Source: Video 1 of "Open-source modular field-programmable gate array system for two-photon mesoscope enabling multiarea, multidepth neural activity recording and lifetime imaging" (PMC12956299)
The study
The authors build an add-on for a large-field two-photon microscope that splits each pulse of an 80 MHz laser into four beams with different delays, and electronics that assign the fluorescence to each beam by arrival time. They test it on the cortex of living mice.

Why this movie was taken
It is the in vivo test in head-fixed double-transgenic mice (Ai162 × Slc17a7-IRES2-Cre) expressing the calcium sensor GCaMP6s (brighter when calcium rises) in cortical excitatory neurons, seen through a cranial window. Four fields across the two hemispheres, each 0.5 × 0.5 mm, are placed side by side. In each, two depths about 32 µm apart are overlaid in magenta and green: colour means beam path, not a different marker. The video legend gives magenta as direct (deeper) and green as indirect (shallower); a related figure legend gives the reverse. Which panel is which area is not stated. Acquired at 15 Hz; printed clock 00:00 to 00:54; no scale bar.

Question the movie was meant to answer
What calcium activity appears in each field and at each depth over time, and how do the signals in the two colours relate in position and timing?

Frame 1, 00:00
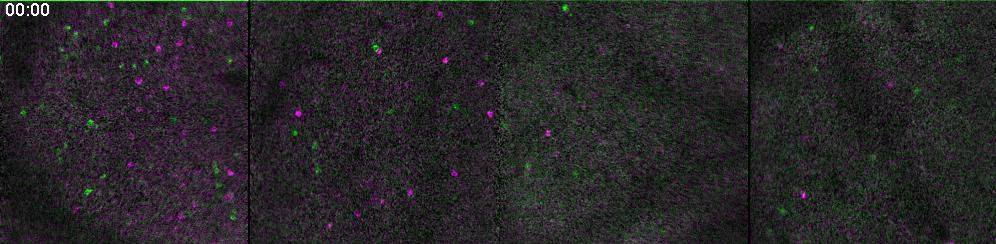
Excitatory neurons in the cortex of a head-fixed mouse are being sampled at two depths in each of four fields. These cells express VGLUT1 (Slc17a7), which loads glutamate into vesicles, and the same gene's Cre line switches on GCaMP6s in them. When a neuron fires, voltage-gated channels admit calcium and GCaMP6s brightens. From other work, the signal rises within a few hundred milliseconds and, in other GCaMP6s mouse lines, half-decays in roughly 0.4 to 0.7 s (PMC4177405), so a burst of spikes becomes one slow flash. Most isolated single spikes go undetected in ordinary GCaMP6 imaging (PMC8060029), so a dark cell is not necessarily silent.

At this moment only a scattered minority of cell bodies stand out, as expected of sparse cortical firing. The first field has the most at both depths, the second fewer, the last two only a handful. Most bright somata appear in one beam path without a partner in the other, which fits separate cells, since 32 µm exceeds a typical soma's diameter. In the second field, two touching somata, one per path, could be neighbours or one cell leaking between paths. Broad dim bands are probably vessel shadows. One frame cannot separate firing cells from those with high resting fluorescence, and which plane is deeper remains uncertain because the legends disagree.

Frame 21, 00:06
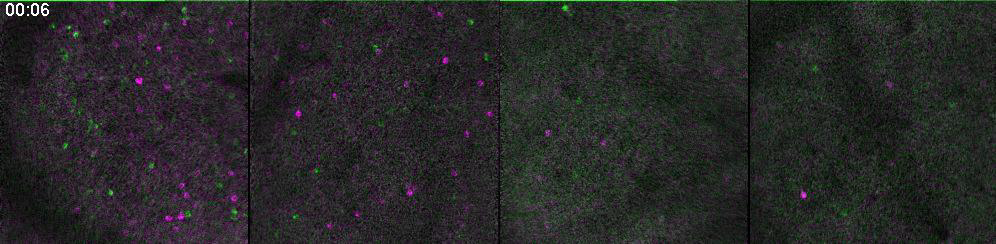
Individual excitatory neurons are now changing calcium on their own schedules, so some of the cells bright at the start were active, not merely high at rest. In the first field, one direct-path soma (naming paths by the video legend) brightens over two to three seconds and stays bright to 00:06. A single brief burst should have faded, so it probably keeps firing. Below it, an indirect-path soma that began bright dims markedly by about 00:02, as GCaMP6s would when firing slows and calcium is cleared. No matching change appears at either cell's position in the other path, which argues against strong leakage between them.

Near the lower edge of that field, several neighbouring direct-path somata brighten around 00:05, with an indirect-path cell beside them. Shared input could explain this, but so could chance. In the third field, a direct-path neuron appears by 00:02 and weakens by 00:06. Activity stays sparse in the last two fields.

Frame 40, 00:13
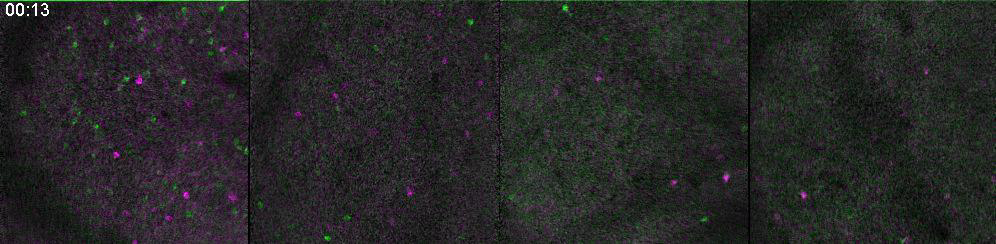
The set of active excitatory neurons turns over: some cells fall quiet while others begin to fire. In the first field's lower-edge group, one direct-path soma fades by about 00:10, and the touching one stays bright until then and is dim by 00:11. A third, just above, strengthens by 00:10 and holds to 00:13. These staggered changes weaken the idea of one shared drive, though shared input could still have started the group. The soma that brightened early in this field remains bright, consistent with continued firing.

Many direct-path somata in the first two fields stand out around 00:07, and fewer do by 00:10. A common shift in network state could explain this, but so could slight tissue motion.

In the third field, two early direct-path cells fade while another rises from about 00:10; a second lights nearby by 00:13. The fourth field's brightest neuron dims by 00:10 and rebounds at 00:12, probably a second burst after calcium was cleared.

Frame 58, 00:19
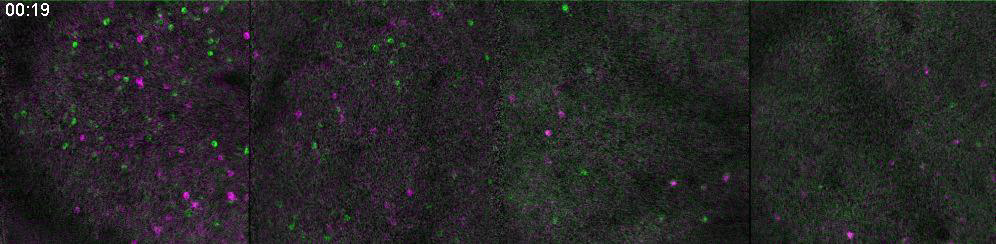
Excitatory neurons at both depths are recruited almost together at the end of this interval, on top of the earlier cell-by-cell turnover. Between 00:18 and 00:19, many more somata stand out in both beam paths of the first field and, less strongly, in the second and third; the fourth gains a few faint ones. In the second field, one indirect-path cell is bright from about 00:15, and several neighbours join by 00:19. In the third, a direct-path cell that was bright at the start and faded by 00:12 strengthens again, so the recruitment includes neurons that fired earlier.

A shared input, or an arousal or movement signal, could raise firing across fields this way. The field borders begin to shift by about 2 µm at 00:19, probably because image alignment is compensating for sideways brain movement, so cells keeping their places cannot exclude movement. Axial motion could also bring other somata into focus, although the broad vessel shadows keep their form. Behaviour is not shown. Similar timing in both paths without matching positions suggests common drive or motion rather than leakage.

Before this, the fourth field's rebounding neuron fades within about two seconds, and another near its lower edge lights by 00:16 to 00:17 and stays bright, probably through continued firing.

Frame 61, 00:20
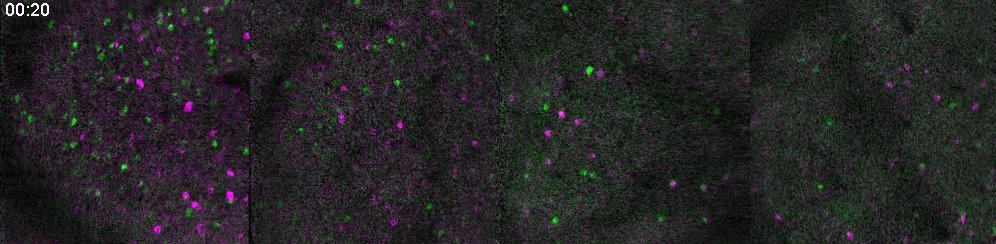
The wave of recruitment strengthens in all four fields, including the third and fourth, while its cells keep separate time courses. In the third field, an indirect-path neuron brightens steeply from barely visible to dominant in about a second, and a direct-path soma beside it rises more slowly; others at both depths join by 00:20. Several direct-path cells in the fourth field, faint at 00:19, also strengthen. In the first field, a faint direct-path soma climbs steadily over about a second, as expected if successive spikes add calcium faster than the cell clears it.

Other neurons fade meanwhile, including a direct-path cell near the top of the first field and one low in the second. Such graded, opposing changes favour real firing. Brain movement accompanies them, however: the field borders stay shifted by about 2 µm, and the diffuse background of the first and third fields has fallen by about a tenth since 00:18, which could reflect widening vessels, a small focus change or display scaling. A brain-wide arousal or movement signal remains a plausible but untested driver. The third field's pair sits side by side with different kinetics, so it is probably two cells rather than leakage between paths.

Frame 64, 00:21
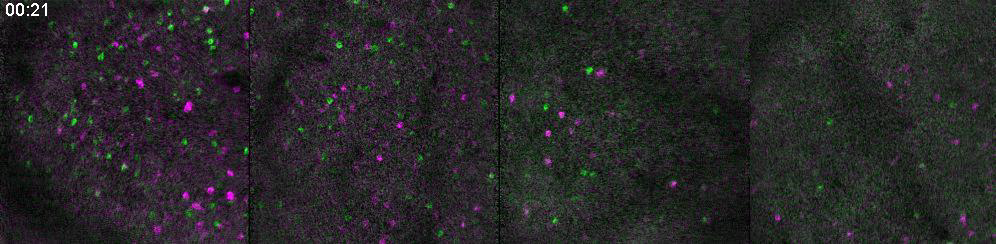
Activity is redistributing within the recruited population rather than simply rising or falling. In the second field, an indirect-path soma and a direct-path soma well below it brighten several-fold in under a second, while a direct-path cell near the first and an indirect-path cell above it weaken. GCaMP6s can rise that fast after a burst. Their coincidence in a single step says little about mechanism, because successive images are smoothed together and fine detail is renewed only at every second frame.

A small movement of the brain probably contributes on other grounds: the field borders, shifted since 00:19, return close to their earlier places here. Some somata in the first two fields also become rings around a dim centre. GCaMP6s is largely excluded from nuclei, so a slightly different optical section, or simply a brighter cytoplasm, would look like this.

Slower changes look like firing. In the third field, the direct-path member of the pair keeps brightening as its indirect-path neighbour weakens, strengthening the case for two cells. Several direct-path neurons in the fourth field fade, so their recruitment was brief.

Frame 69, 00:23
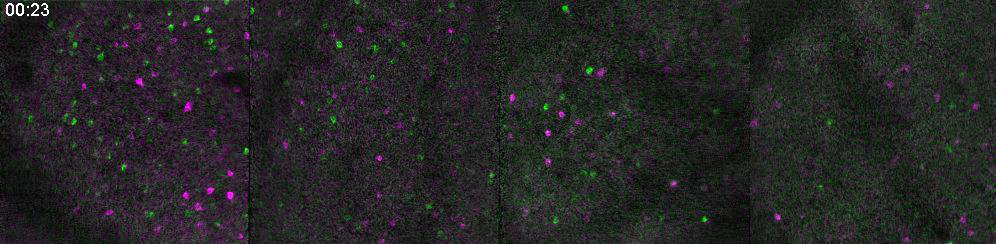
The recruited population is quieting as calcium is cleared from many cells faster than new spikes replace it. This is clearest in the second field, where an indirect-path soma and several direct-path neurons around it fade over about a second, roughly the pace expected of GCaMP6s after a burst. The direct-path cell that appeared suddenly at 00:21 also weakens. Many fainter direct-path somata in the first field dim too.

The decline is not uniform. Just below the fading indirect-path soma, a second one lights by 00:22 and remains at 00:23, with a dim centre that is probably its nucleus. In the third field, a direct-path neuron emerges at about 00:22 and an indirect-path cell near the lower edge strengthens, while the adjacent pair stays bright. The first field's lower-edge group also largely persists, probably through continued firing.

Gradual fading favours calcium clearance, though axial drift could still contribute. No matching signal replaces the fading cells in the other path, which again argues against leakage.

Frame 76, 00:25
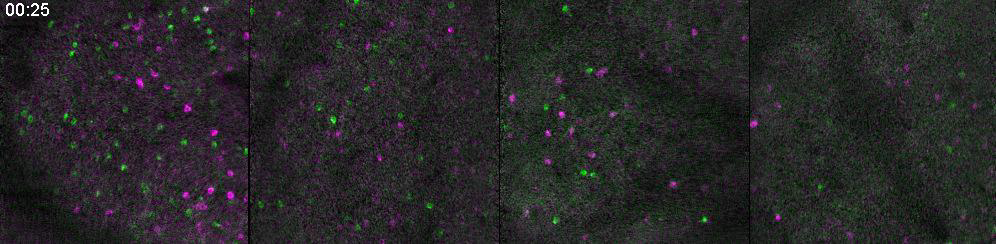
The quieting reaches all four fields at both depths, with a common minimum near 00:24, and then reverses into a second broad round of recruitment that is already close to the first in strength in the third field. Most cells in this round had also been active around 00:20, so much of the same population is re-engaged, but some neurons are new. In the first field, a direct-path soma below a long-bright cell climbs from faint at 00:23 to one of the brightest by 00:25, a gradual rise that fits repeated spiking. An indirect-path cell near it peaks around 00:24, then weakens, with no matching change in the direct path.

In the second field, an indirect-path neuron strengthens as one above it fades. In the third, two adjacent indirect-path cells brighten while the earlier side-by-side pair dims, its indirect-path member recovering slightly by 00:25. A direct-path cell at the fourth field's edge doubles in brightness.

Several first-field direct-path somata dim at 00:23 and return at 00:25, following the same fall and rise. The field borders barely move during this rise, so firing explains it better than sideways motion, although slight axial motion cannot be excluded. The shared timing suggests a common drive across fields, untested here.

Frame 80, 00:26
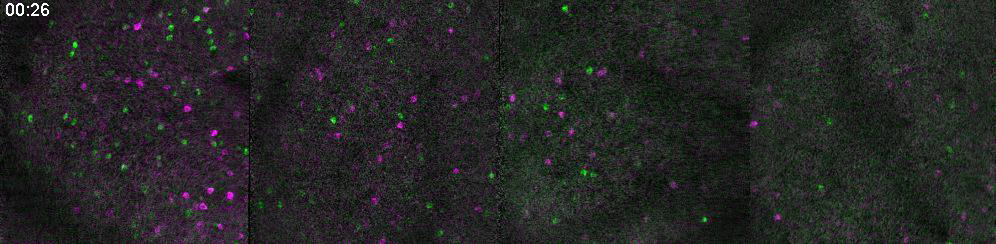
The second round of recruitment peaks in all four fields at both depths within about a second, around 00:26, and starts to recede as the interval ends. In the second field, a direct-path soma strengthens within about two-thirds of a second and stays bright, as expected when a burst loads GCaMP6s with calcium. An indirect-path cell just above it peaks slightly later, and another direct-path soma nearby stands out by 00:26. The offsets in position and timing favour separate neighbours over leakage, perhaps sharing input. Near the top of the first field, a direct-path neuron keeps strengthening and persists, so it probably fired repeatedly.

The third field's direct-path cells turn down first. One fades steadily through the interval, as calcium clearance would produce, and another peaks and then drops, while an indirect-path cell close by rises and begins to fall, and the adjacent indirect-path pair stays bright. The fourth field rises and returns to about its starting level.

The near-simultaneous peak across fields and depths fits a shared drive, on which individual neurons keep their own timing. Slight axial motion could contribute to the sharper drops.

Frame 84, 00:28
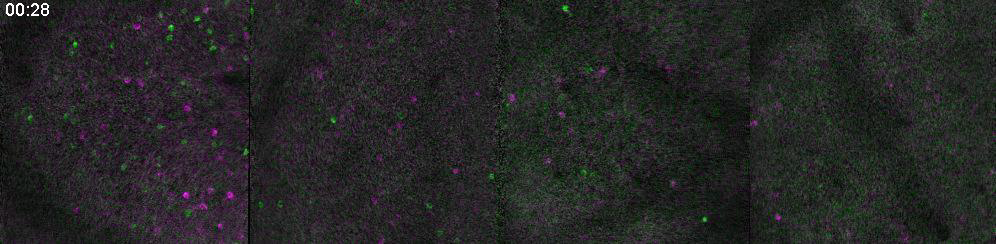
Excitatory neurons now quieten at both depths in all four fields, ending the second round of recruitment. Many somata lose signal progressively over the interval, the pace expected when firing slows and GCaMP6s releases calcium as the cells clear it. In the second field, the direct-path soma that had just strengthened fades steadily along with the indirect-path cell above it, while another indirect-path neuron stays bright until late 00:27 and weakens by 00:28. The third field's adjacent indirect-path pair dims too.

A minority resist the decline: two first-field lower-edge somata and an indirect-path cell at the third field's lower edge remain bright, probably through continued firing, while one lower-edge neighbour drops by late 00:27.

This shared decline suggests a network-wide withdrawal of drive, perhaps falling arousal, which is untested here. The broad vessel shadows keep their form, so no large movement accompanies the losses. A focus change of a few micrometres would not show there, but the smooth fading of many cells favours calcium clearance.

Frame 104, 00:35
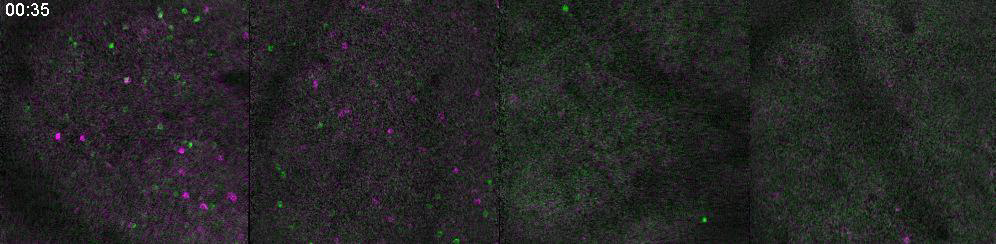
Excitatory neurons in the first two fields hold a low level of activity with continuing turnover, while the third and fourth fall almost silent, so the shared decline has split by region. In the first field, two neighbouring direct-path somata light by 00:30 and stay bright to 00:35, probably through repeated spiking, but two direct-path cells above the lower-edge group fade, leaving the field's overall level little changed. Nearer the lower edge, a direct-path soma emerges at 00:29 and strengthens; the indirect-path cell touching it becomes clear only around 00:32 to 00:33. That lag favours two cells over leakage. The long-bright lower-edge somata persist.

The second field recovers slightly around 00:30, with scattered somata at both depths. The third loses most of its cells by 00:32, leaving mainly two indirect-path neurons. Such different courses suggest local drive rather than one brain-wide signal.

One first-field soma, direct-path at 00:28, shows overlapping signal in both paths from 00:30. Its direct-path signal then eases while its indirect-path signal keeps rising to 00:35. A fixed leak would keep the two in proportion, so stacked cells are more likely, although some leakage could add to them.

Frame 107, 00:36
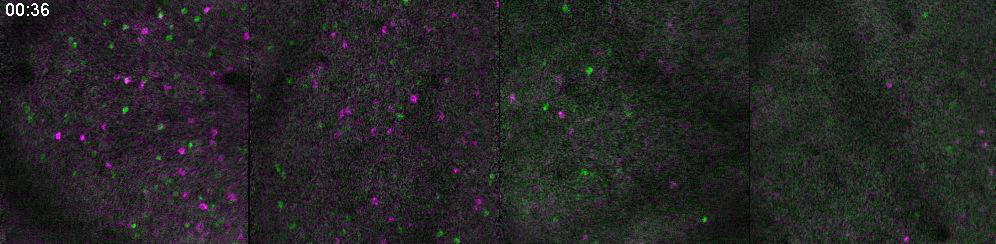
Excitatory neurons at both depths are recruited in all four fields within about a second, so the regional split seen before 00:35 gives way to a shared rise. In the third field, nearly silent until now, a direct-path soma and an indirect-path soma close to it emerge and keep strengthening, and two more indirect-path cells climb alongside them. A direct-path cell in the second field and an indirect-path cell in the middle of the first climb step by step, as GCaMP6s would while repeated spikes load calcium. The fourth field gains only a few weaker cells.

This common onset suggests an input reaching both hemispheres, perhaps arousal or movement, which is untested. Long-bright cells keep their places and outlines, so axial motion probably contributes little. One indirect-path cell near the top of the first field fades meanwhile, so the drive does not override individual firing. The first field's overlapping soma gains direct-path signal while its indirect-path signal slips back, which again favours stacked cells over fixed leakage.

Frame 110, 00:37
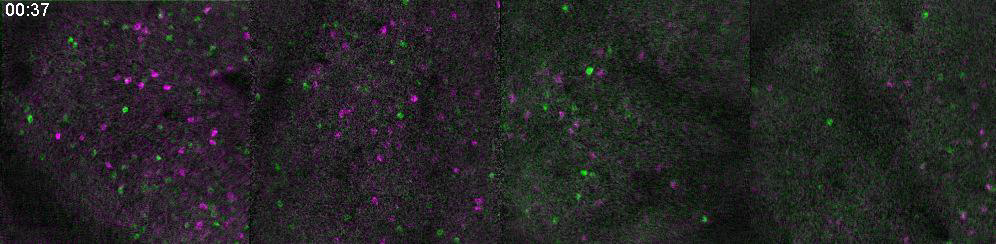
Excitatory neurons in the fourth field now join the shared recruitment in number, while the active set elsewhere turns over. There, an indirect-path soma goes from faint to clearly bright within about two-thirds of a second and stays so, as GCaMP6s would after a burst; a direct-path cell near its lower edge also emerges. In the first field, two touching direct-path somata strengthen, another appears among the group in the upper middle, and an indirect-path cell at the opposite side brightens. The third field's leading direct-path soma dims while its indirect-path neighbours strengthen and fainter direct-path cells appear, so firing is not rising uniformly.

Midway through, the field borders shift by about 2 µm although cells keep their places, probably because image alignment corrected sideways brain motion. Movement could either alter focus or accompany arousal. The rise had begun more than a second earlier, and the fourth-field soma was already climbing before the shift, which favours firing. Most brightening cells lack a strong partner in the other path, so leakage explains little.

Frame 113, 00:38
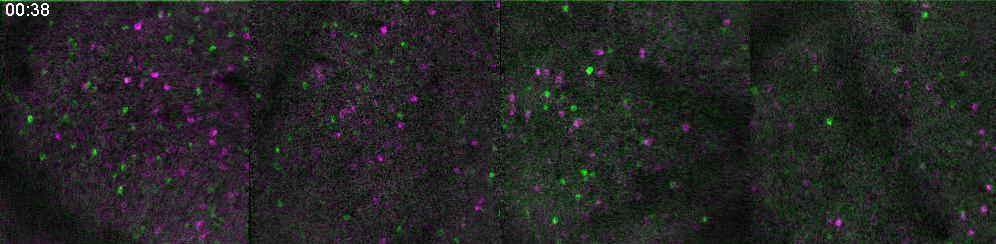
The third and fourth fields climb toward their strongest activity while excitatory neurons in the first two have levelled off or begun to decline, so the shared rise is now out of step between regions. In the third field, scattered direct-path somata and two indirect-path cells among them strengthen progressively, as expected when repeated spikes load calcium faster than it is cleared. A direct-path neuron near the fourth field's lower edge climbs in the same graded way from barely visible.

In the first field, a touching indirect-path pair and a mid-field indirect-path soma fade progressively, probably through calcium clearance, while another indirect-path cell below them brightens and many direct-path cells hold. The second field's lower direct-path cells fade too, though one near its top strengthens.

These graded, opposing changes favour local differences in firing over one sudden focus change, although the field borders remain shifted. Two adjacent first-field somata, one per path, emerge over about two-thirds of a second and stand out by 00:38. Their offset and gradual rise suggest neighbours, perhaps sharing input.

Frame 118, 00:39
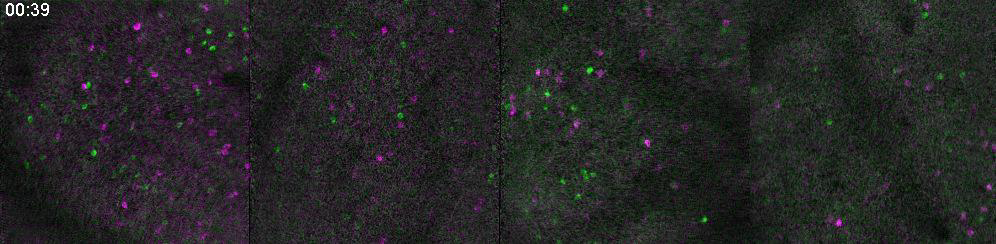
The recruitment peaks in the third and fourth fields just after 00:38, about a second later than in the first two, and then recruited excitatory neurons begin to quieten at both depths while small local groups take over. In the first field, a mid-field indirect-path soma and a direct-path soma above it fade over about a second or more, as expected when firing slows and calcium is cleared. The adjacent pair strengthens and stays bright, one soma per path and still offset, which favours two firing neighbours.

Farther across that field, several clustered indirect-path cells and a nearby direct-path soma emerge and keep brightening, perhaps through shared local input. They start at different moments, one having climbed since about 00:37, so firing explains them better than a single change of focus.

In the third field, an indirect-path cell at the lower edge fades away while a direct-path soma and another indirect-path cell strengthen. The second field loses many direct-path cells but gains a few indirect-path ones. The fourth field's recently recruited indirect-path soma weakens, consistent with a brief burst.

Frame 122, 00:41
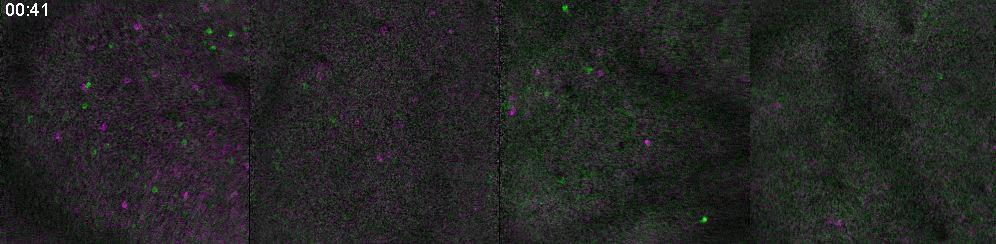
Excitatory neurons quieten together at both depths in all four fields, ending this round of recruitment. In the third field, a mid-field direct-path soma and the indirect-path cell above it fade progressively, as expected when spiking stops and calcium is cleared from GCaMP6s; an indirect-path cluster below them fades as well. The fourth field's brightest direct-path soma falls to a third of its level, leaving that field almost silent. The common timing suggests a shared loss of drive, such as falling arousal, which is untested.

A few cells resist, including the third field's bright indirect-path cell at the lower edge, which even strengthens, and some of the first field's clustered indirect-path somata, probably through continued firing. Low in the first field, an indirect-path and a direct-path soma climb gradually against the trend, so they are probably firing.

The field borders return to their earlier places around 00:40, so brain movement ends at about the same time as the recruitment. That fits a movement or arousal bout, but a change of focus could deepen some of the losses.

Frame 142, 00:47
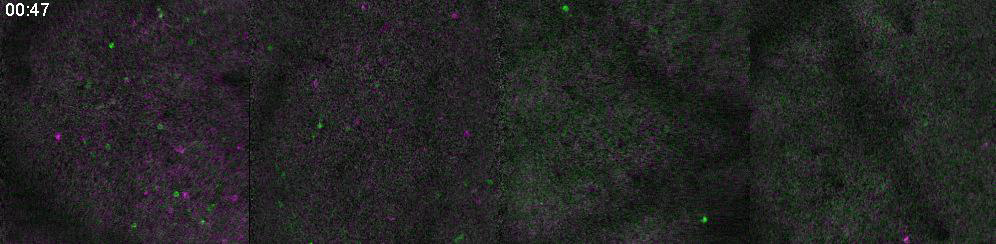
Local activity in the first field replaces the shared rounds, while the third and fourth fall almost silent. Low in the first field, a direct-path soma is strong by 00:42 and weakens by 00:47, while the indirect-path soma beside it climbs gradually. Fixed leakage would make both change together, so these are probably two neurons firing on different schedules. Above them, an indirect-path soma fades from about 00:43, and an adjoining direct-path soma emerges by 00:45, again a handover without matched timing. The clustered indirect-path cells that resisted the last decline also fade, consistent with calcium clearance.

The third field's last clear direct-path soma disappears by about 00:45. Its two bright indirect-path neurons stay nearly steady; the lower one was dark at the start of the movie, so it is probably firing, whereas the upper one could simply have high resting calcium. In the second field, a direct-path cell near the top brightens by 00:44 and dims by 00:47, and an indirect-path cell strengthens over seconds, as does a direct-path cell at the fourth's lower edge, probably through repeated spiking. Such scattered, gradual gains favour local input over one shared drive or sudden axial motion. Overall activity is now below its level at the start in every field.

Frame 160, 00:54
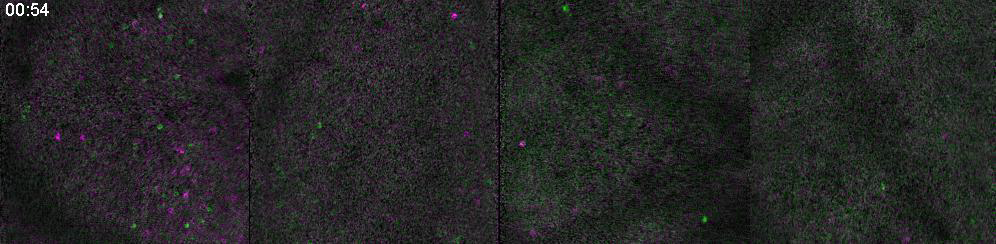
Excitatory neurons stay sparse, with single cells coming and going and only a slight upturn near the end. In the first field, an indirect-path soma in the upper half loses much of its signal by 00:51 and several lower-edge cells at both depths weaken, as expected when calcium is cleared. The fourth field's lower-edge direct-path cell fades within about two seconds, so its climb was transient. Against this trend, the direct-path soma near the top of the second field strengthens again from 00:48 and stays bright, probably through repeated spiking.

From about 00:52, a few direct-path somata return in the first field, including one beside the long-bright cell, and the second field rises briefly, but neither amounts to another shared round. An indirect-path neuron in the fourth field gains signal slowly over the whole interval. A third-field direct-path soma appears at 00:54; it could be starting to fire, but too few images remain to tell. The third field's two indirect-path neurons remain bright without matching direct-path signals. Across the movie, most cells kept separate positions and schedules, which argues against strong leakage.

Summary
Cortical excitatory neurons fire sparsely. Each burst admits calcium, which brightens GCaMP6s until spiking slows and the calcium is cleared. At 00:00 only scattered somata stood out at either depth, and until about 00:18 cells mostly turned over individually. From 00:18 neurons at both depths were recruited in all four fields, reaching half of their rise at about 00:20. Activity fell in all fields to a common minimum near 00:24 and rose again to a second peak at 00:26, nearly as strong as the first and slightly stronger in the third field, before ending by 00:28. The first two fields then held a low, shifting activity while the third and fourth fell almost silent.

A third broad recruitment began at 00:35. It peaked near 00:37 in the first two fields and about a second later in the third and fourth. By 00:41 most cells had quietened, and activity stayed below its starting level, with local events mainly in the first two fields. Shared input or arousal could drive the broad rounds, with individual cells responding differently. The field borders shifted by about 2 µm during the first and third rounds, so brain movement accompanied those and may have altered some signals.

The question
The movie answers this partly. Activity differs by field: the first is usually busiest, the third and fourth are recruited mainly in the three broad rounds and are nearly silent between 00:32 and 00:35 and after 00:45. Both depths carry scattered active cells, and within a field their average activity peaks within about a second of each other in every round. Yet most bright somata lack a clear partner in the other path, and neighbours change on different schedules (00:20–00:21, 00:41–00:47). This favours separate neurons over strong leakage. At isolated cells a faint matched signal, typically 5–8% of the change, does appear in the other path; weak leakage, out-of-focus light or video colour compression could all cause it. One first-field soma overlaps in both paths from 00:30, but the two signals change in proportion over time, so stacked cells are more likely than a fixed leak. Without single-path controls and raw data, true leakage cannot be measured. The movie cannot settle which path is deeper or which area each field shows.

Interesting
1. Broad recruitment occurred three times, peaking near 00:21, 00:26 and 00:38, across fields in both hemispheres. Border shifts accompanied the first and third but not the rise of the second. Elsewhere, cholinergic and noradrenergic axons carry a movement-related signal coordinated across the dorsal cortex (PMC10238096), a possible source. I am confident of the shared rises, but unsure of their cause; three events do not establish a rhythm. Record pupil, running and brain motion for longer, with a calcium-insensitive reference.

2. During the third round, the third and fourth fields peaked about a second after the first two, whereas the second round peaked almost together in all four. Regional inputs may delay or outlast a common drive. I am fairly sure of the lag, but it was seen only once. Identify each area, compare unsmoothed, motion-corrected traces over many rounds, and silence candidate inputs.

3. An indirect-path neuron near the top of the third field stands out in every frame. It could fire persistently, have high resting calcium or express excess GCaMP6s, perhaps as an unhealthy cell. I am confident it persists, not why. Use targeted electrical recording, a calcium-independent measure of expression and re-imaging over days.

